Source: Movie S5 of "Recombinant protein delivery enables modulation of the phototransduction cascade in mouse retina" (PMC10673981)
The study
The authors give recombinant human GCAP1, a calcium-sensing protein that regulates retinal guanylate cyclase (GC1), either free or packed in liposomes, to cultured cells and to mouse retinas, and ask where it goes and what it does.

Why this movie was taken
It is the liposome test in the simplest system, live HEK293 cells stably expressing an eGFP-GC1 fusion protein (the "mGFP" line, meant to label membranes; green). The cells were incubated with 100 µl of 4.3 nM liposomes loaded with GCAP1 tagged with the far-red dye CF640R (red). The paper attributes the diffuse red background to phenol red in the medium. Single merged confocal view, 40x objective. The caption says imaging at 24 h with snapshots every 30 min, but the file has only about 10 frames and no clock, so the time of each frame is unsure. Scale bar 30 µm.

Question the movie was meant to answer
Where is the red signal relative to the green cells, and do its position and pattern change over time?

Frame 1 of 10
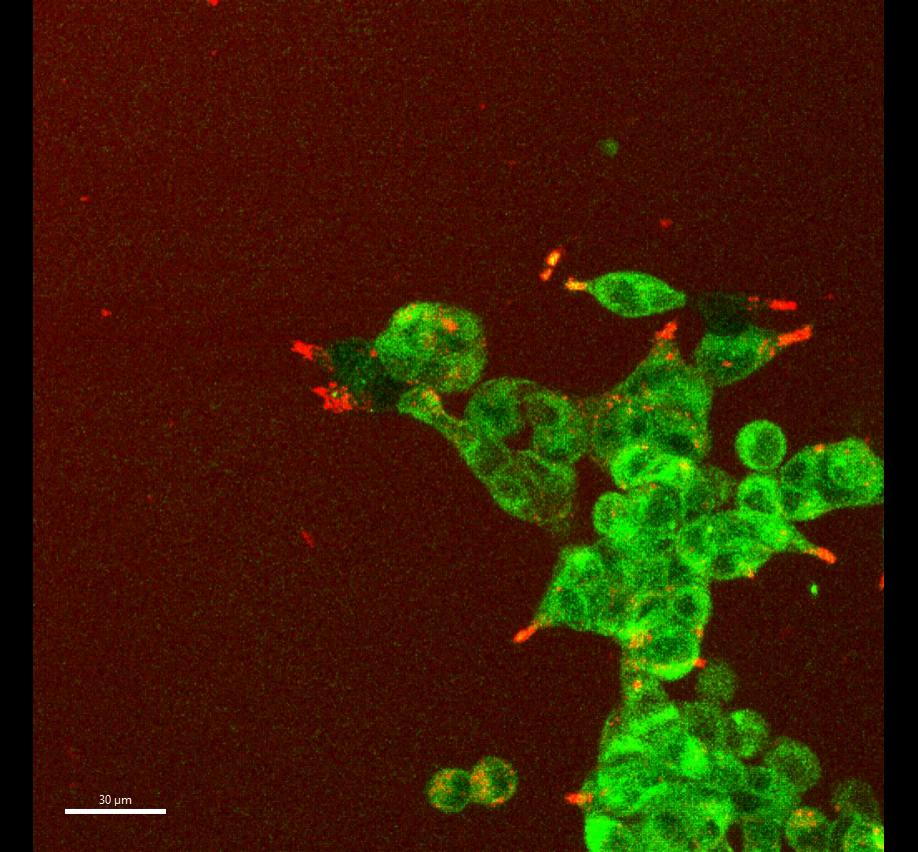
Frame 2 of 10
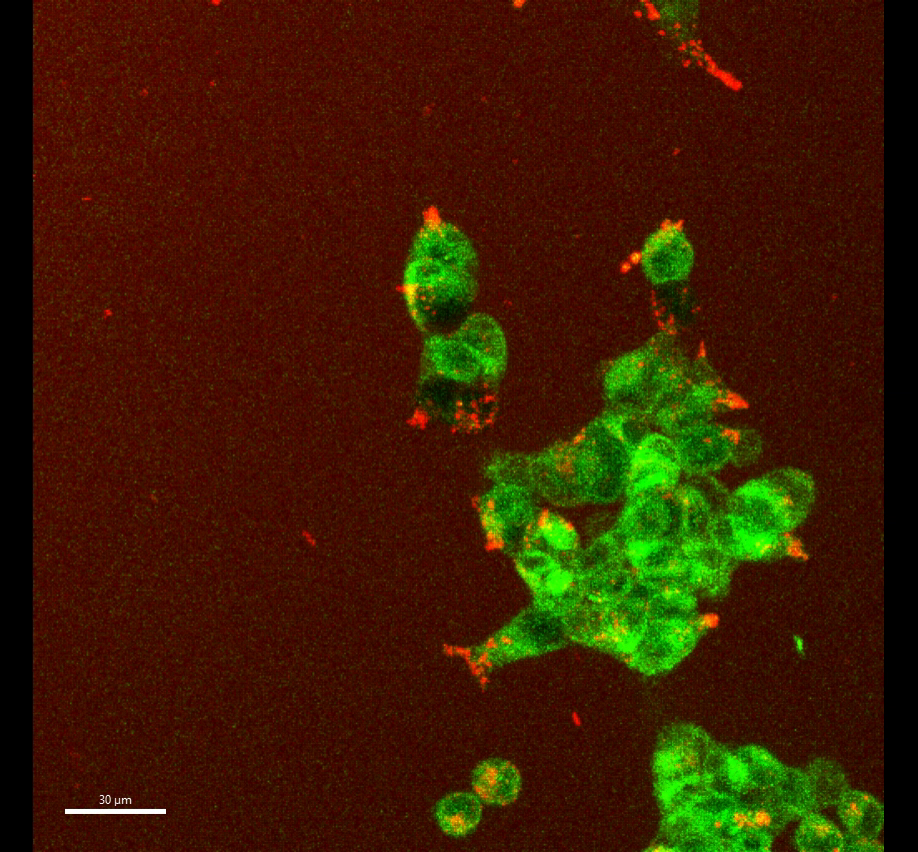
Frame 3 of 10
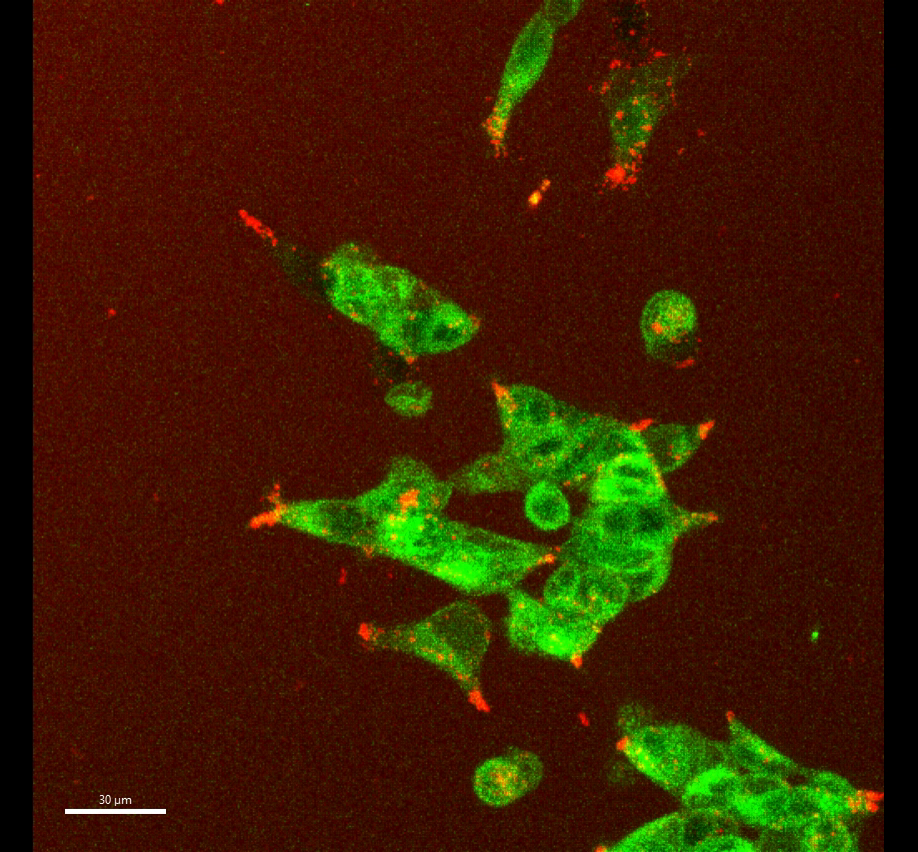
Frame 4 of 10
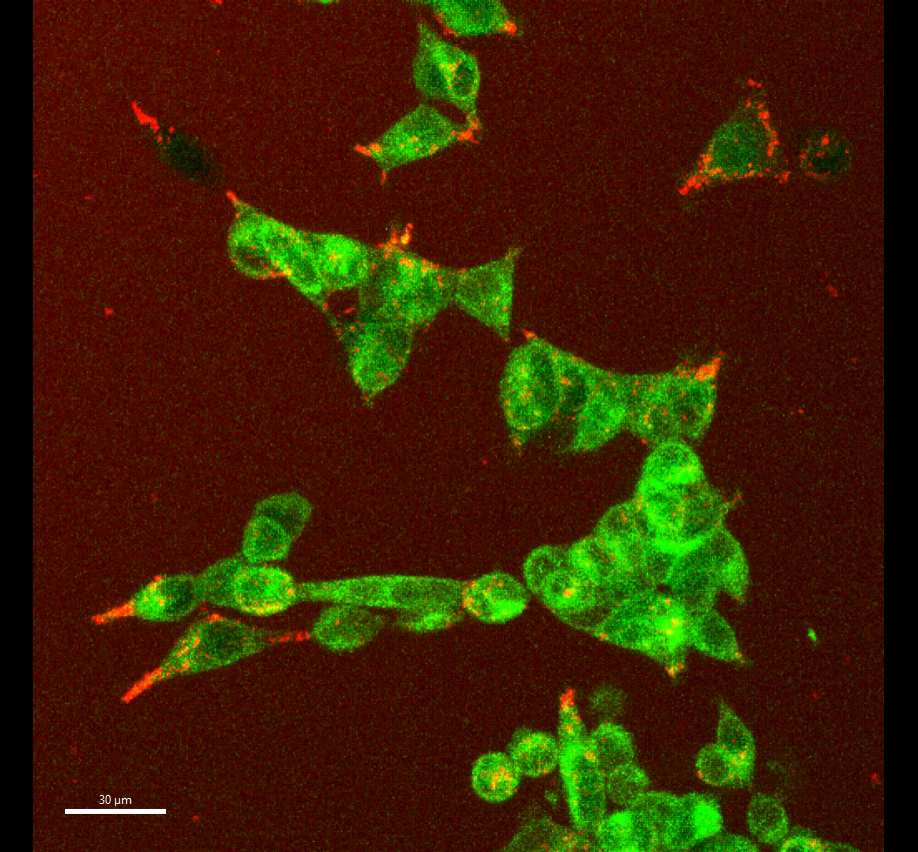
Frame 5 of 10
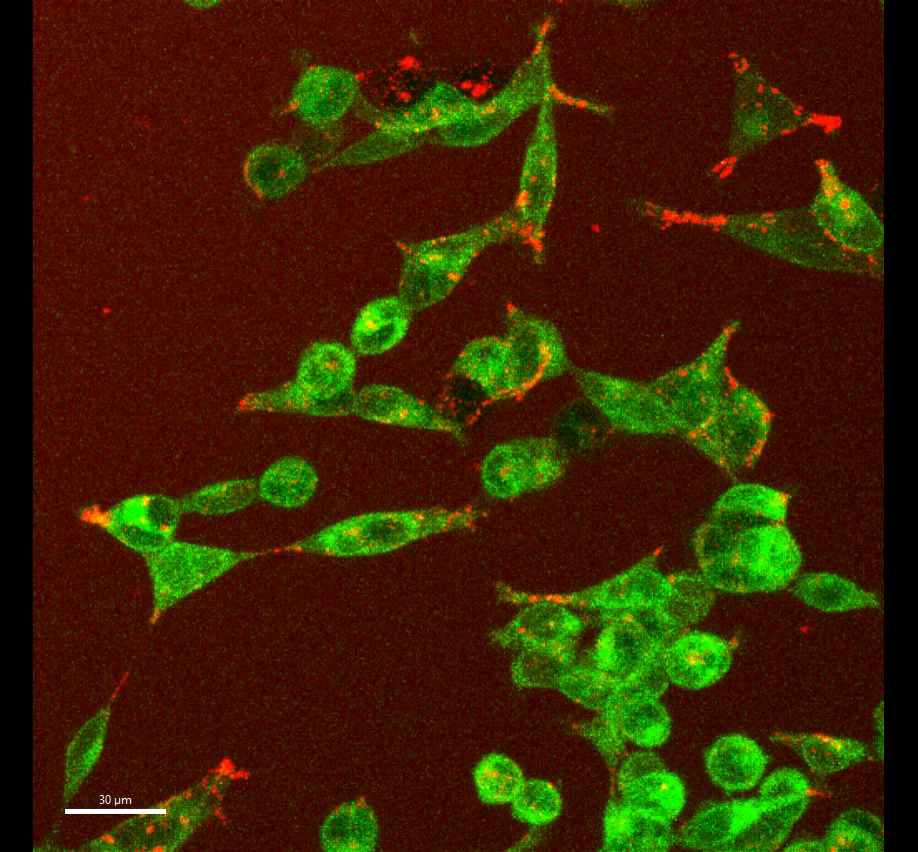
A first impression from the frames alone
GCAP1 collects selectively at tapered process ends, even with little eGFP-GC1. Seen: dense caps sit on many tapered ends, sometimes at both ends of one cell, while most of the free cell margin is bare. Nearly unlabelled cells have equally strong caps, and some tapered ends have none. Inference: capture may depend on adhesive or retracting tail membrane, matrix, curvature or rearward sweeping of surface cargo rather than on GC1. The notes report similar edge deposits with free GCAP1, so the tag or protein could be sticky without liposomes.

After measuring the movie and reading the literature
Labelled GCAP1 collects at tapered cell tips
In the early frames of this one liposome movie, 70 of 106 pointed cell ends carried a dense patch of the red-labelled protein against 31 of 461 stretches of smooth cell edge, and the size of the patch did not follow how much of the target enzyme (GC1) the cell visibly made.

Tests that would show the cause are missing: no adhesion, membrane or actin marker, no empty labelled liposomes or inert tagged protein, no cells without GC1. One available test came out against a general rule: free GCAP1 on the soluble-GFP line (S4) shows no tip bias (16 of 145 tips, 20 of 226 flat sites).

What is seen is firm for this movie. In frames 1-5 red lies in dense, finger-shaped patches at pointed cell ends. Under the same rule, 70 of 106 tips and 31 of 461 flat-margin sites are marked; other thresholds and a mask made from green alone give the same answer. A second test, rolling the red pattern around each outline, agrees (p<=0.001). So 36 tips are bare and some flat margin is marked: a strong preference, not exclusivity. By frames 8-10 it is weaker (21 of 78 v 25 of 280); the rolling test no longer detects it.

Patch size does not follow local eGFP-GC1 (rho 0.05-0.16, not significant). Six large patches in frames 1-4 sit where green is only 9-14 grey levels above background. These are few, may repeat cells, and faint green is present at high gain. The automatic count found only four dark tips, none capped at the main threshold. GC1-driven capture is thus unlikely but open, more so because the bias is clear in both movies of the eGFP-GC1 line and not in S4.

Free GCAP1 on that line (S3, one colony) repeats the bias: 13 of 35 v 5 of 129 in three spaced frames. Free dye, in the other line, marks 0 of 132 tips. Liposomes are therefore not required, and dye alone does not do it. Fig. 2b places free-protein signal in the plane where cells look flat.

My reading, at about even odds, is that sticky cargo is held on thin, attached ends before uptake. Attachment and later transfer are inferred. 'Retracting tails' is not supported: red was no higher beside retracted margin and in this movie higher beside advanced margin. Sweeping and extra membrane at thin tips remain possible.

The paper shows the caps in Fig. 2c and plots one in Fig. S4a as surface signal, without describing tips in passages read. Fig. S3 shows marginal dots mainly on dark cells. Viruses on filopodia or retraction fibres before entry are the nearest opened precedent (PMC2518865). It is an under-described new case of a known kind.

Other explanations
1. Sweeping of surface-bound or glass-bound aggregates to the tips, about 25%. For: substrate particles exist in S3, S4 and a few in S5; red is higher beside advanced margin in S5 and S4. Against: only 11-17 free particles per frame early in S5; transport not seen because snapshots are sparse.
2. Capture by GC1, about 8%. For: tip bias is clear in both mGFP movies (surface eGFP-GC1) and not in cGFP S4, although cGFP cells also express GC1. Against: no correlation with eGFP-GC1 (rho 0.05-0.16), six caps on nearly dark cells, red next to dark cells in S4 and Fig. S3 while most bright green cells carry little. Faint or uneven surface GC1 not excluded.
3. Geometry only (two membranes per pixel at thin tips), about 10%. For: tips are thin, and no thickness correction is possible because eGFP-GC1 also labels inside cells. Against: median tip peak is 5-31 times the flat-margin peak in frames 1-5.
4. Bleed-through, saturation or display artefact, about 2%. Against: checks and caps with green only 9-14 above background.
5. Cell fragments or debris, about 5%: the orange doublet in frame 1 (G 62) may be one; most caps join cells.

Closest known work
Nearest opened: PMC2518865 (passages). Fluorescent HPV-16 pseudovirions on HeLa cells move along filopodia or retraction fibres by actin retrograde flow before entry, and the authors cite the same for enveloped RNA viruses. Same: external particles on thin cell processes ahead of uptake. Differs: virus, HeLa, fast tracking and actin inhibitors, transport rather than dense end caps. What is left as new: only the cargo (GCAP1 liposomes and free tagged GCAP1), the count of caps on tips in mGFP HEK293 cells, and the lack of relation to eGFP-GC1.
PMC10673981 (source, opened in passages): shows the caps, calls them surface accumulation.
Not opened, search openings only: PMC9163104 (bulky glycoprotein MUC1 accumulates on protrusions); PMC11349668, PMC9023195 (migrasomes at retraction-fibre ends, contents made by the cell).
Nine searches returned no paper on liposome or GCAP1 caps at HEK293 tips; titles and abstracts of open papers only.

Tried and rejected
A check counted the scale bar as tips; rerun masked. The looser 87/103 cap count had no matched flat-margin count; replaced by a check. A check gave no output and was rerun faster as a check. Retraction v advance: no support for retracting tails. Free-particle counts: do not show clearing, so sweeping is neither shown nor excluded. Automatic dark-cell rate: only 4 tips, 0 capped at +60, too few and biased, so no rate is claimed. S4: no tip bias in matched counts (16/145 v 20/226); one sub-test (green mask, +60: 4/49 v 2/175, p 0.02) was positive but its +30 version was not (5/49 v 17/175), so not used as support. Frames 8-10: my first report said the bias was lost; the matched count still finds 21/78 v 25/280 (and rho -0.26, p 0.04 with eGFP-GC1), so it is only weakened. Cap tracking between main frames not attempted: cells move too far.

